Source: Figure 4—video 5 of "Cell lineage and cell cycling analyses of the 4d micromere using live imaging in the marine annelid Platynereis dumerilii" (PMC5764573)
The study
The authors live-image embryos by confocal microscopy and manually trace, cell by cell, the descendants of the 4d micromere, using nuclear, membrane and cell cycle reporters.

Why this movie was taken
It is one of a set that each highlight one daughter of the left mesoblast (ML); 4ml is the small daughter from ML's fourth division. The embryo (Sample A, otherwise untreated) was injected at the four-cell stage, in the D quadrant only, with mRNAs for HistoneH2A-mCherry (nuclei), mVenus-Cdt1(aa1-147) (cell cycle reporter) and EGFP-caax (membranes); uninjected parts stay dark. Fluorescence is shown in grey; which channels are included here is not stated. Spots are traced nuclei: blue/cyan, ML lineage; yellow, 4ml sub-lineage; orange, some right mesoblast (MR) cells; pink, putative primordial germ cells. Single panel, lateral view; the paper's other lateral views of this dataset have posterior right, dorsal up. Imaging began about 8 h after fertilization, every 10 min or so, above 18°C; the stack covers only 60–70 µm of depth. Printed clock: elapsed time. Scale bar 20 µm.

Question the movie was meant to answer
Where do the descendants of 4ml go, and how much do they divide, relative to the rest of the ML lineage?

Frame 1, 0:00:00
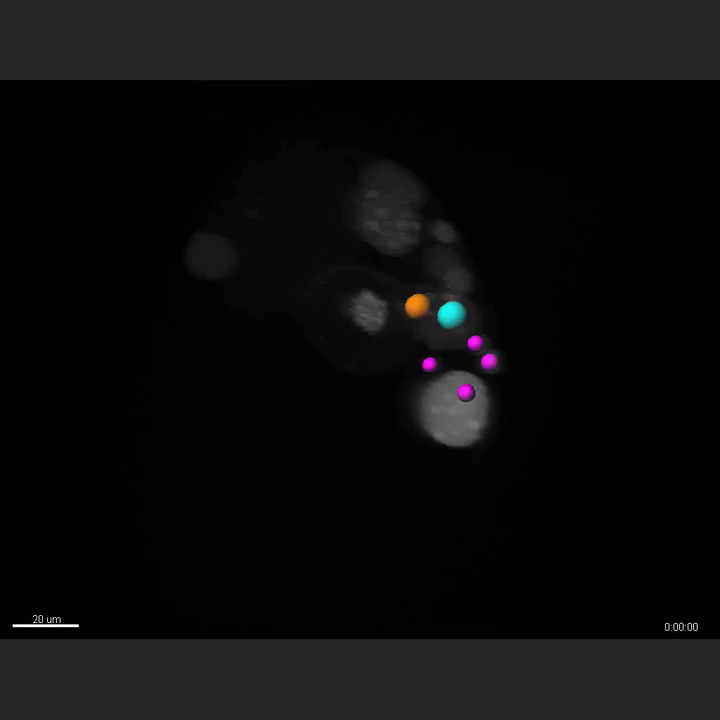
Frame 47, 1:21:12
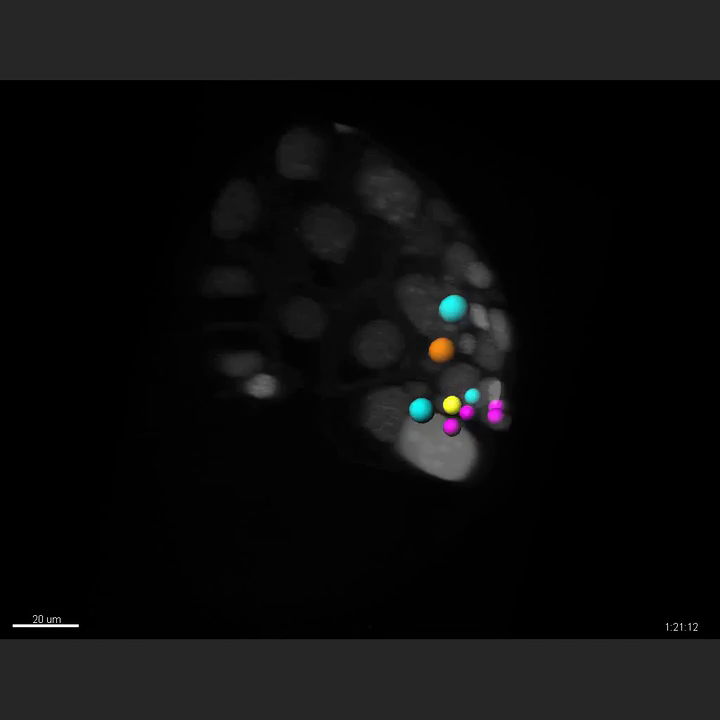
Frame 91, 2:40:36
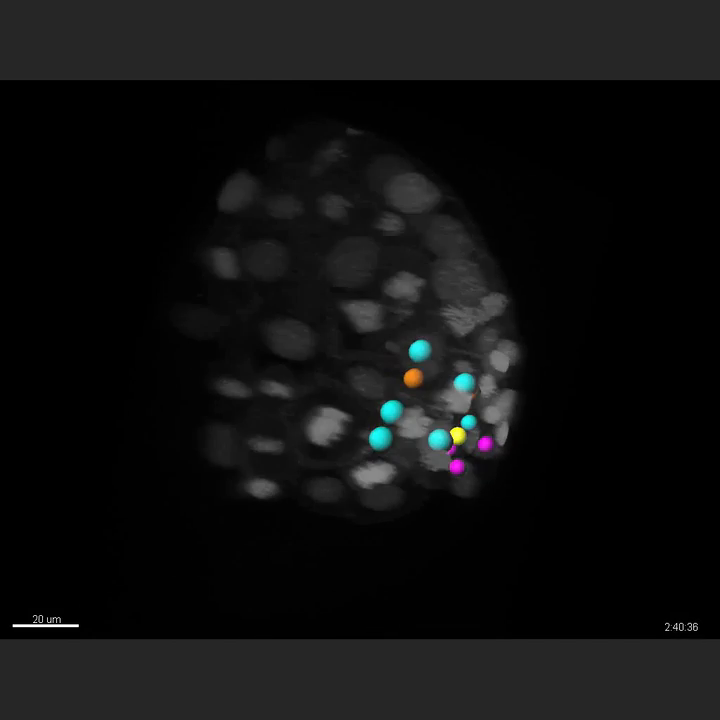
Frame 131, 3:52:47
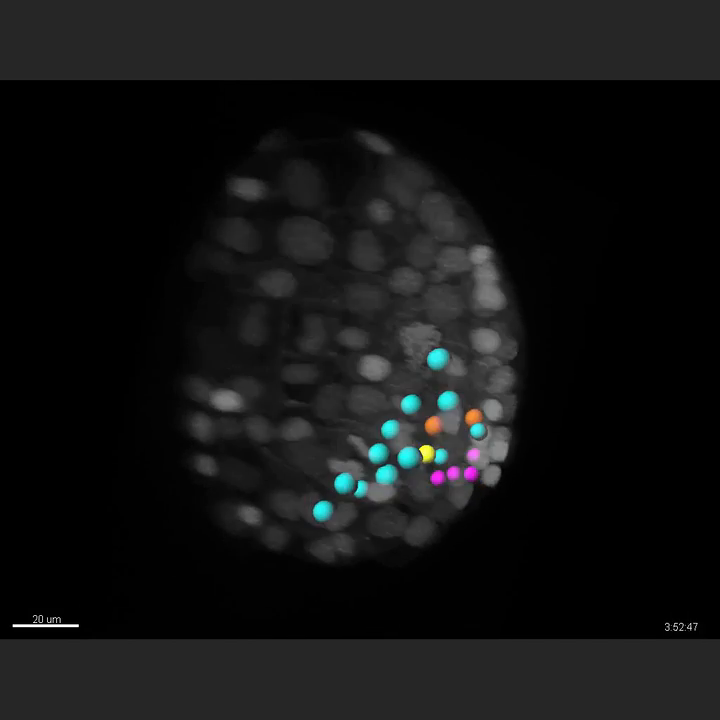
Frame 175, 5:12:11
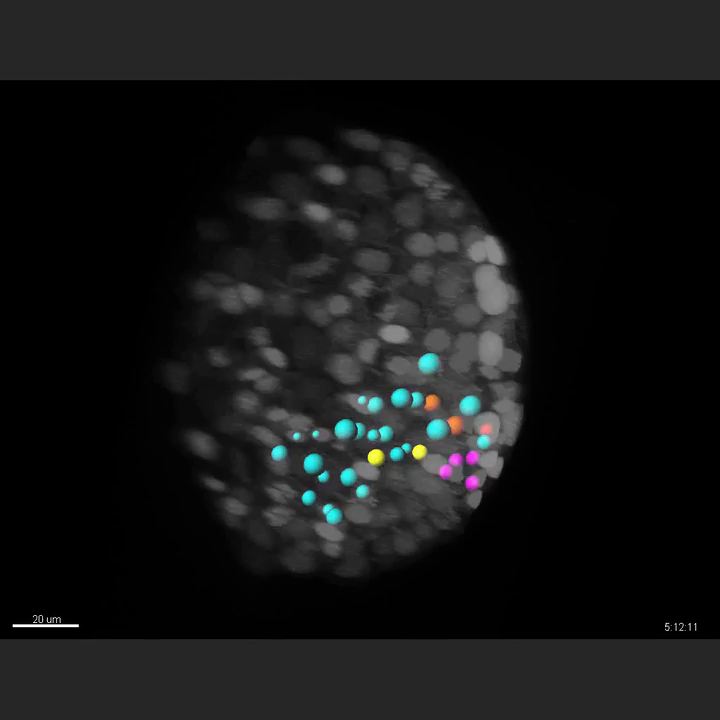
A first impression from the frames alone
First-cycle length is graded by birth order among ML daughters, and the long pause is not inherited. Seen: 4ml stays single from its birth (0:37:54-0:52:20) until 4:18:03-4:32:29, and 3ml waits at least four hours. 5ml waits nearly two hours, and 6ml and 7ml under one hour. 4ml's anterior daughter then divides after only 1.6-2 h. Untraced neighbours and ML keep dividing during 4ml's pause, so conditions allow mitosis. Inference: a property of the newborn cell, such as small volume, nucleus-to-cytoplasm ratio or an inherited factor shared with the even earlier, quiescent germ cells, sets a timer that is reset at the first division. One lineage from germ cell to late daughter may form a continuous quiescence gradient, not two classes.

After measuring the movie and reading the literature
Early small mesoderm cells pause, then divide together
In one worm embryo, the two small mesoderm cells budded just after the germ cells waited about four hours and then divided at the same time point, while four larger, later-born sisters waited one to two hours; because the very small last-born sister also waits over three hours, birth order alone does not explain the pause.

The left mesoblast of Platynereis buds germ cell precursors, then 3ml and 4ml, then four segment founders, leaving a very small growth-zone precursor, 8ML. The first reader saw early daughters wait longer before dividing and proposed a timer graded by birth order and reset at the first division.

The key tests could not be run. The 3ml/4ml timing comes from one embryo, one side and one tracing. In Sample B small nuclei sit beside 4D without evident mitosis for about 2.4 h and are then lost. Volumes and cell cycle phase of the paused cells were not measured.

Within that embryo the waits are real. Counting stacks, not repeated frames, 3ml waits about 249 min, 4ml 220, 5ml 112, 6ml and 7ml about 50, and 8ml about 5 stacks. Neighbours divide meanwhile.

The reader's explanation meets a counterexample. 8ML, the last-born, waits about 200-227 min, and a long first cycle is drawn in 6 of 6 8ML/8MR half-trees from three embryos. Birth order alone therefore fails. All 3 small daughters (3ml, 4ml, 8ML) are slow and all 4 larger ones are faster. But small cells also have non-segmental fates, and 5ml and 6ml, similar in outline, differ twofold. Size and fate cannot be separated, and no cause is shown.

3ml and 4ml, born three stacks apart, divide in the same stack (frame 147; tree level). This hints at common release. It is one pair; other mesoderm cells divide close to the same time, so chance remains likely.

'The pause is not inherited' holds for one 4ml daughter (about 2 h) but not clearly for its sister (about 3.2 h), while segmental cycles have slowed by then.

The paper plots these intervals in its trees and states that 8ML is slow, germ cells quiescent, and 3ml/4ml small with few mitoses. In the passages read I found no comment on the 3ml/4ml wait; the Discussion calls 3ml-8ml fast cycling, which its tree does not support for 3ml and 4ml. Longer cycles in smaller embryonic cells are known in C. elegans. What remains is an unremarked detail of a published figure and a case against birth order. Tracing 3ml/r and 4ml/r in Samples B and C with volumes and Cdt1 levels would decide: same-time division on both sides favours common release; scaling with volume favours size.

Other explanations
1. Birth-order timer or inherited factor diluted at each budding (the reader's). For: 3ml to 6ml decline monotonically. Against: plateau 6ml=7ml=8ml and slow last-born 8ML. About 0.12 as sole account.
2. Fate-specific cycle programmes, size incidental. For: slow cells are those the paper assigns to germ, head or growth-zone fates. Against: segmental 5ml is intermediate. About 0.45; not separable from size here.
3. Common release of 3ml and 4ml. For: same division stack in 1 of 1 pair despite births 3 stacks apart; one daughter of each divides at about stacks 38-39. Against: several other ML cells also divide within about a stack of 27, so coincidence is not rare; 4ml's daughters then differ by 7 stacks; n=1. About 0.25; can coexist with 2 or size.
4. Tracing error. For: manual, crowded, 10-min sampling. Against: continuous single spots; but all views share one tracing. A 3ml/4ml swap would not remove the wait. About 0.07.
5. Imaging damage. Against: neighbours and ML divide, 3ml/4ml resume. About 0.03.

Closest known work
Nearest: PMC5764573 (opened), the source: same embryo, intervals plotted; slow 8ML and quiescent pPGCs stated. Left as new: reading out the 3ml/4ml wait, its same-stack end, and that 8ML breaks a birth-order rule.
PMC4309120 (opened, first part): C. elegans embryonic cycle duration scales with measured cell volume, with lineage-dependent powers. Same kind of relation; here volumes are unmeasured and the animal differs.
PMC3724503 (opened, passages): Crepidula 4d lineage; 4mL/5mL are very small teloblast daughters and sisters 2mL1/2mL2 divide hours apart; no size-to-pause rule in the passages read.
PMC3348064 (search abstract only): Platynereis PGCs take up EdU only shortly before gastrulation.
PMC2676505 (search abstract only): Ilyanassa division chronology.
Fischer and Arendt 2013, cited by the source for early ML divisions, was not found in the open search, so earlier description is not excluded.

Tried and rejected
Smooth birth-order gradient: rejected (steps, plateau, slow 8ML). Frame-based timing: rejected, frames repeat or nearly repeat between stacks. A brief 8-px second blob for 3ml at stack 21 was treated as occlusion because one spot follows. Sample B tracing abandoned: overlapping nuclei, bright projection. Cdt1 phase of paused 3ml/4ml not read: the movie is grey and the published traces omit these cells. Spot size not used as cell size. Against my reading: 5ml versus 6ml twofold at similar size; unequal 4ml daughters; other ML divisions near stack 27.

